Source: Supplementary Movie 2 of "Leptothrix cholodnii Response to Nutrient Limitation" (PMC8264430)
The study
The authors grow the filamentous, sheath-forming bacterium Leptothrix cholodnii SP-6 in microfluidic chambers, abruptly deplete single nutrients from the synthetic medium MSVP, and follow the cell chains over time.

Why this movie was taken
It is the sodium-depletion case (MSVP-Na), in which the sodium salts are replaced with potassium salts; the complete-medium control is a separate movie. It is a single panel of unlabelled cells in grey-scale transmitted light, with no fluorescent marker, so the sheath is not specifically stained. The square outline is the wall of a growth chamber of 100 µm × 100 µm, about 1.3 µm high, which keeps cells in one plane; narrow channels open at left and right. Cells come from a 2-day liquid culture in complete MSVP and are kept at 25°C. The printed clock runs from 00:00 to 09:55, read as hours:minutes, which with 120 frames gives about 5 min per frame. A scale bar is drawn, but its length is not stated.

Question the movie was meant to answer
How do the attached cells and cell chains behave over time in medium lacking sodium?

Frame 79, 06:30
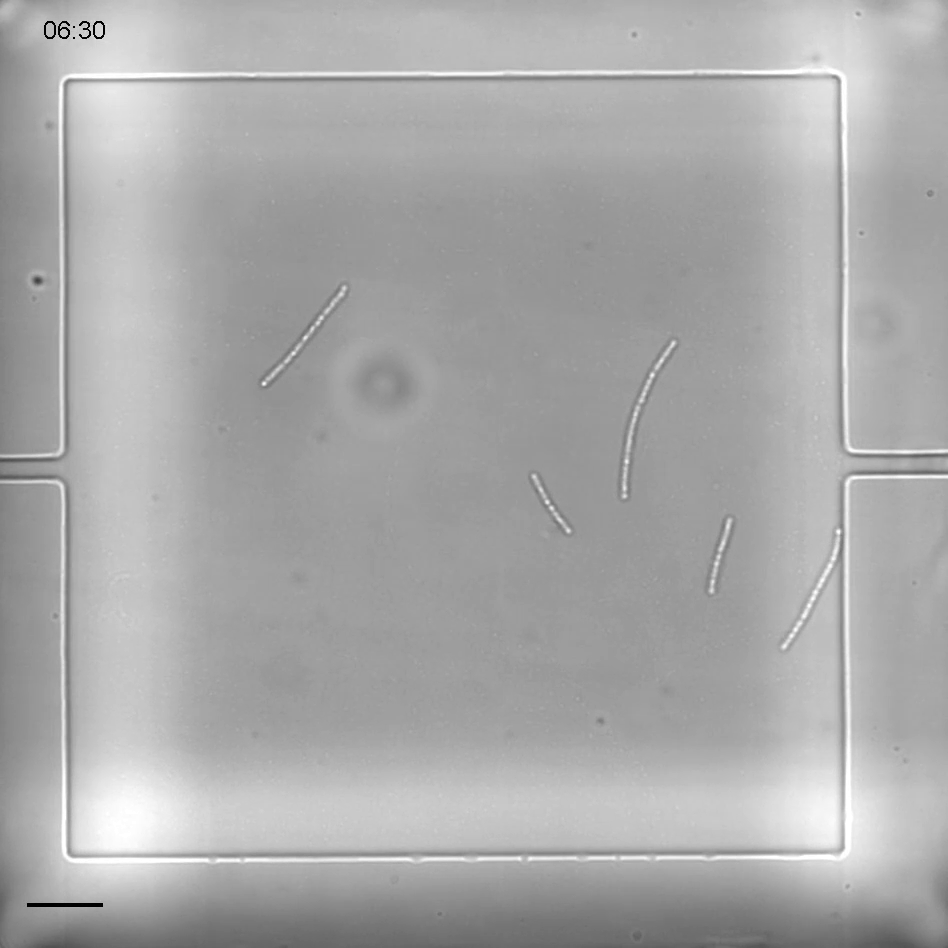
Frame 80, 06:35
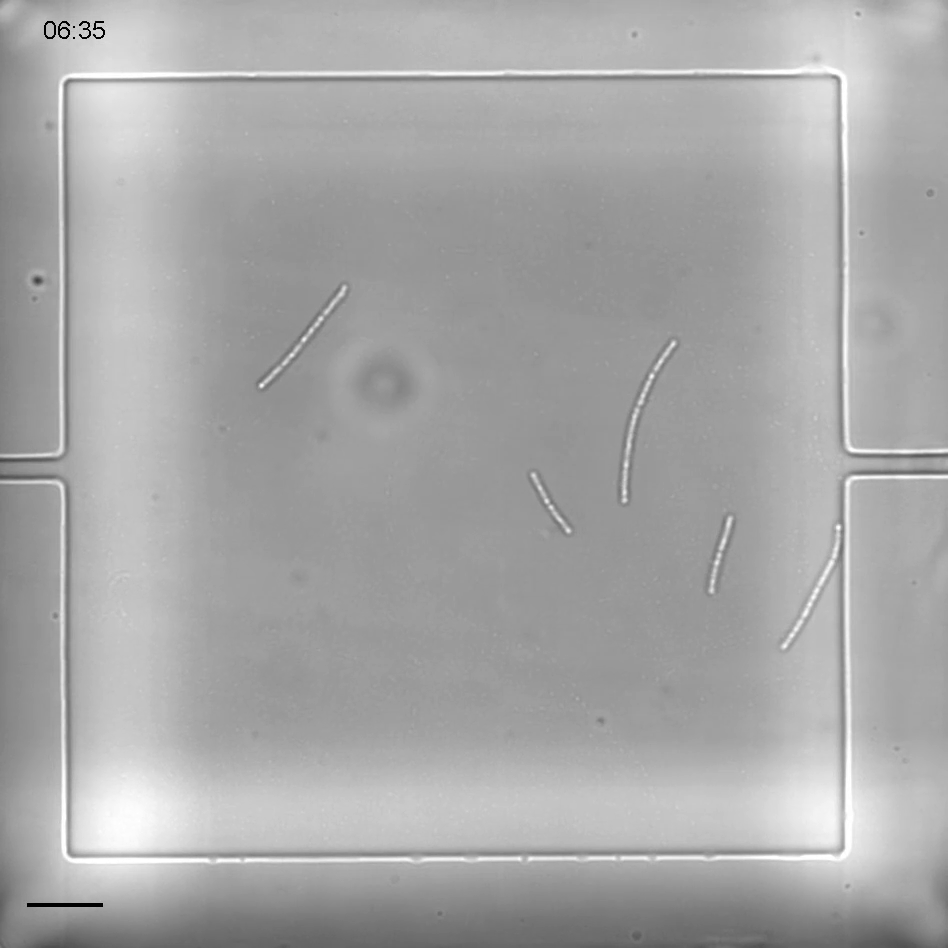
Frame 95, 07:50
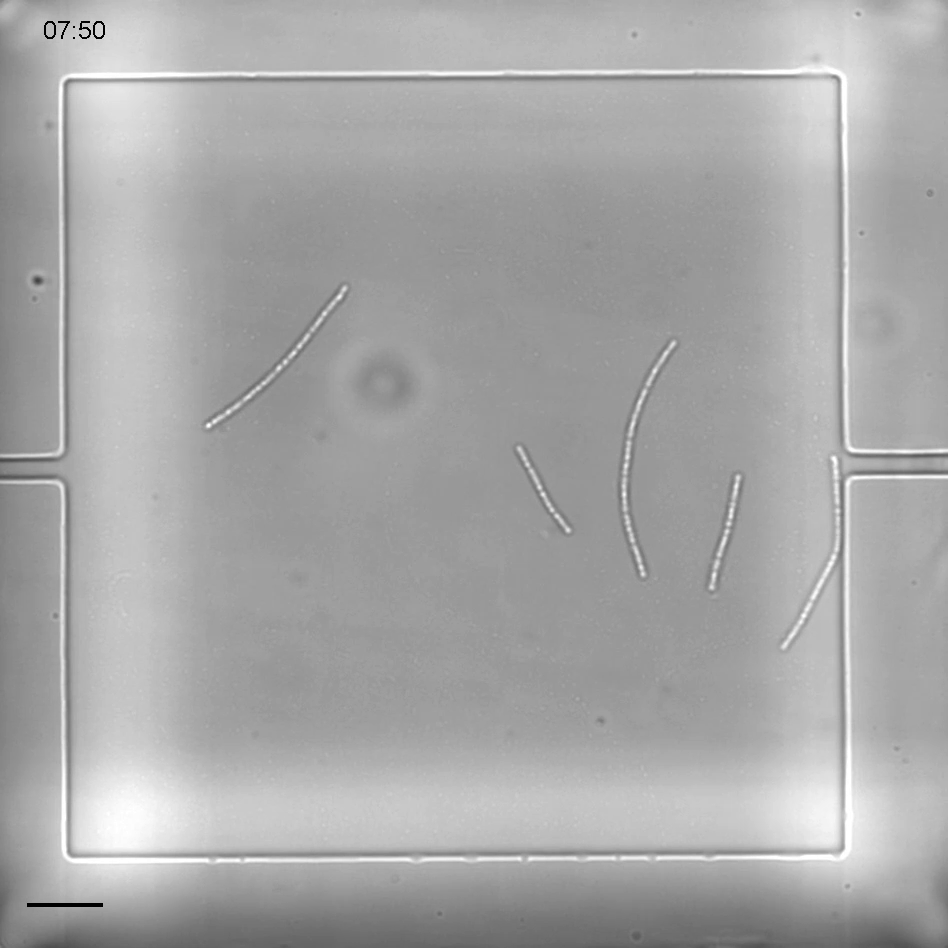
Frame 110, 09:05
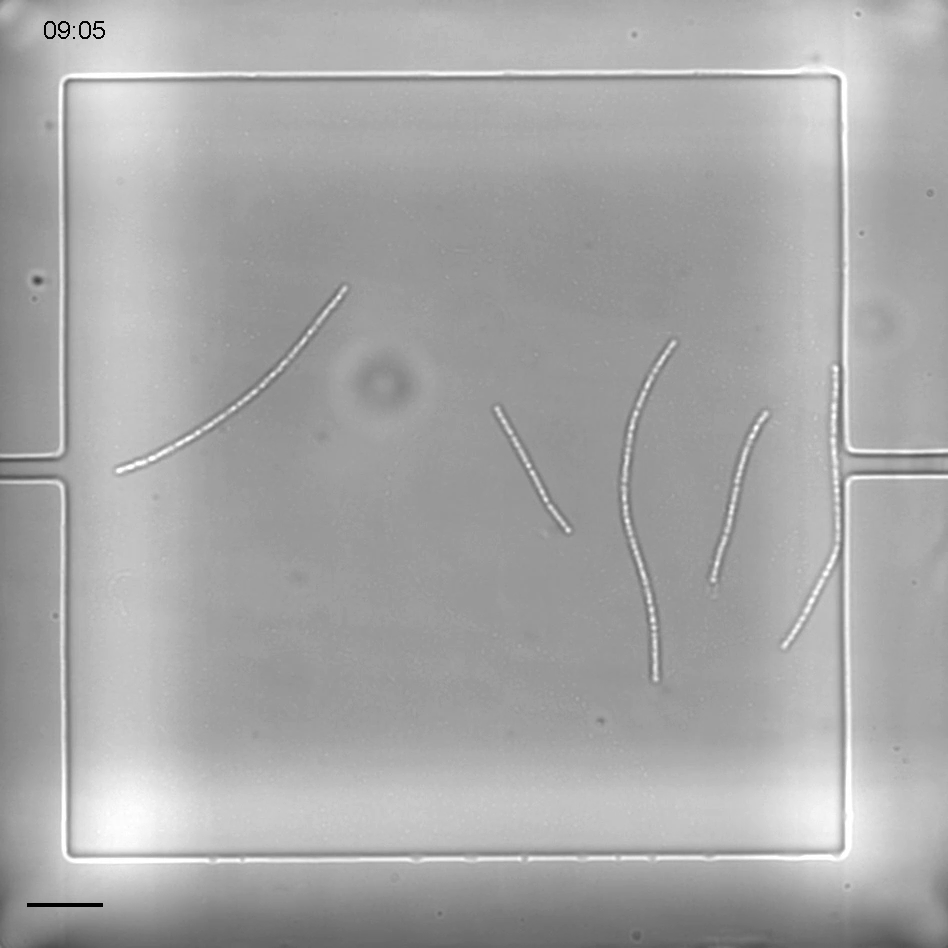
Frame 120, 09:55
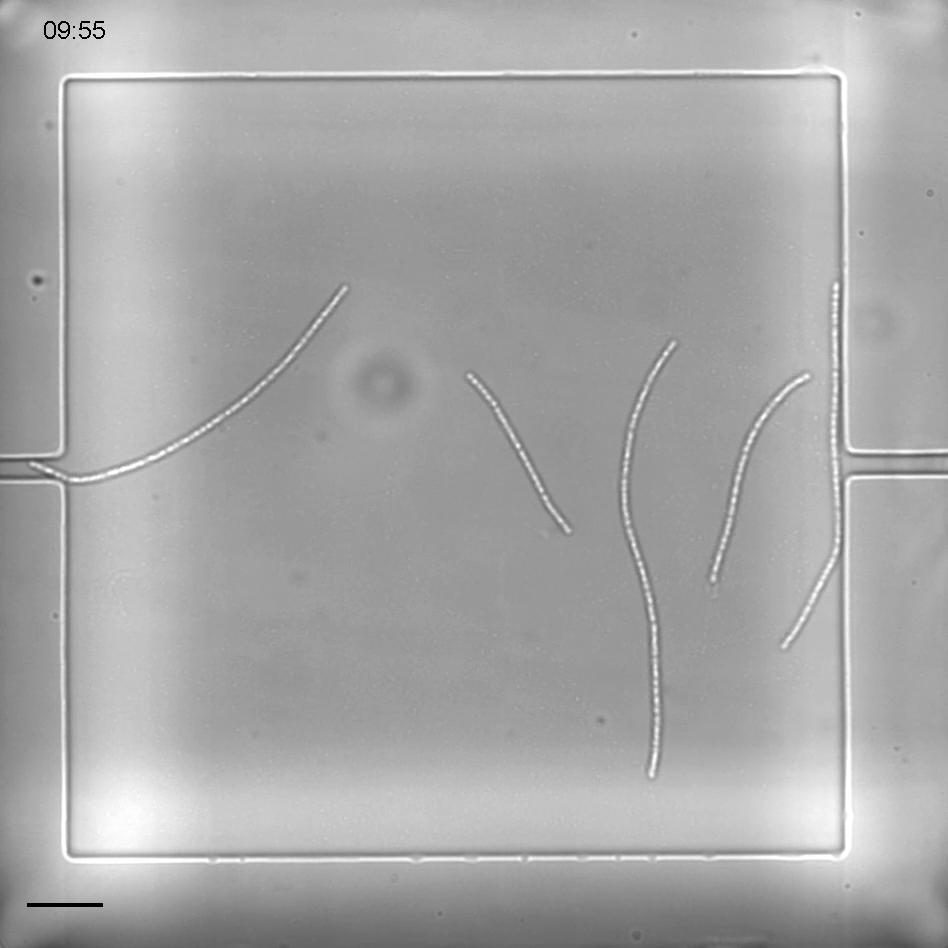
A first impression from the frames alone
Rear end of a growing chain creeps forward and leaves a fixed remnant. Seen: from about 06:45 to 08:40 the previously fixed rear end bead moves about 1.5 µm toward the advancing tip. The bead stays bright and the chain keeps elongating. A faint straight-sided strip stays at the vacated place to the end. Inference: growth against surface drag should push a loosened rear end backward, not forward. A forward slide therefore needs a pull from ahead, such as tip adhesion under tension, flow drag or some form of gliding. The strip is probably vacated sheath. The background explains neither the pull nor the cell chain moving relative to its own secreted coat. It is one event in one chain.

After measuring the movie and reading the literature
Bacterial chain slides forward, leaving faint remnant behind
One of five growing chains of sheath-forming bacteria slid about 1.4 µm forward along its own fixed track, left a faint remnant (probably empty sheath) at its old starting point, and then nearly stopped sliding.

No stain, dye, tracer beads or stopped flow exist for this movie, so what the remnant is made of and what drives the slide are untested. What is measured is one event, in 1 of 5 chains.

Leptothrix chains grow by division inside a self-made sheath that sticks to the chamber. Normally a rear end stays put while a tip advances. The first reader saw one rear move, and that is correct. I measured all five rears on their own axes. Four shift by 0.3 µm or less over the second half of the movie. The short chain's rear goes from 0.52 µm at 06:35 to 1.93 µm at 09:05, and then only to 2.00 µm. The chamber does not drift, and the bead stays bright, so the end cell did not fade in place.

When the slide stops, five overlapping windows over the rear part all lose 0.7-1.1 µm/h. At the onset four of five gain speed and one does not, so the claim that the whole rear part moved is supported, not proven. The chain keeps to the same line to within 0.1 µm over its middle, and 0.2 µm next to the rear. After subtracting the rear shift, cell-length growth stays roughly steady, so the slide is added to growth. Two faint rails with a brighter cap appear where the cells left, and at none of the other four rears. The simplest reading is a chain sliding along a surface-bound sheath, leaving its oldest end empty.

The reader is right that growth against drag alone should not pull a rear forward. It is only partly right that the background explains nothing. In the patchy mode the paper describes a tip cell moving ahead on a polymer track, with stained sheath spanning gaps between cells, and the carbon movie shows the same. The force here could be tip pull, cell motility, tension from a held forward part, polymer filling a closed end, or local flow. The stop came while the tip was turning, seen once.

The source prints this event: in Figure 1A the fixed arrowhead stays at the old rear while the cells sit ahead of a faint remnant, without comment in the text. By eye I saw no equivalent in 2 of 2 normal-mode comparison movies, with few chains. No sodium link can be claimed. Empty sheaths left during growth are known in a related species; the strain's earlier tracking study was not available to read.

Verdict: a real single event, a new case of a known kind, of modest interest.

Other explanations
1. End cell lysed or faded in place, about 4%. Against: the bead stays bright and moves continuously.

2. Only the end cell shortened, about 7%. For: one of five windows shows no speed gain at the onset, and windows overlap. Against: all five lose speed together at the stop, and corrected cell-length growth does not dip.

3. Debris or an older remnant, about 3%. Against: nothing beyond the halo before frame 82, none at 4 of 4 other rears. A hidden cap is not excluded, but a closed sheath end would also give that.

4. Drift or focus, about 1%. Against: 0.04 µm drift or less; other rears move 0.3 µm or less. The defocused episode, about frames 45-61, precedes the slip.

Rival forces, given that sliding is real:
5. Flow drag, about 10%. Against: 0 of 4 other chains slide and chains advance in different directions. Local flow not measured.

6. Passive mechanics, about 35%: a growing chain pulled by a forward part held to the surface, or pushed from behind by polymer filling a closed sheath end. For: no motor is needed and the remnant looks capped. This movie cannot separate it from active motility.

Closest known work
Nearest, and opened: PMC8264430 (source, in part). Same chain printed in Figure 1A without comment, and cell movement relative to sheath described in the patchy mode. Left as new: the measured, gapless, stop-start slip of one whole chain from its rear during fast growth.

PMC3060100 (opened, passages): most L. ochracea sheaths are empty remains left as cells grow; other species, iron-encrusted, no tracking.

PMC5037351 (opened, passages): OUMS1 fragments move WITH their sheath, driving force left open; here the coat stays.

PMC12078188 (opened, passages): Leptothrix cells abandon tubules or die and lyse; no tracking.

PMC4381217 (abstract only): hollow sheaths through autolysis in OUMS1; not what is seen here.

Kunoh et al. 2020, the source's cited direct tracking of this strain, was not found in the open search and not read. It may already describe rear slips.

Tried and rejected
The first kymograph's rear-edge table was discarded: the path missed the early bead sideways and the threshold caught an inner bead. Edges were re-measured on straight axes. The cross-section numbers and strip intensities are off-axis or confounded by the halo and not used; the two rails rest on the averaged picture. A sodium effect is rejected as untestable: 1 of 5 chains here, no rate to compare. A growth surge as the cause was checked: corrected cell-length growth is roughly steady (0.026, 0.029, 0.028 per frame). Measurements that went against or weakened the reading: one onset window without a speed gain, a failed sixth window, overlapping windows, a 0.2-0.3 µm apparent creep in three other rears, and a 0.2 µm sideways shift of the midline nearest the rear.

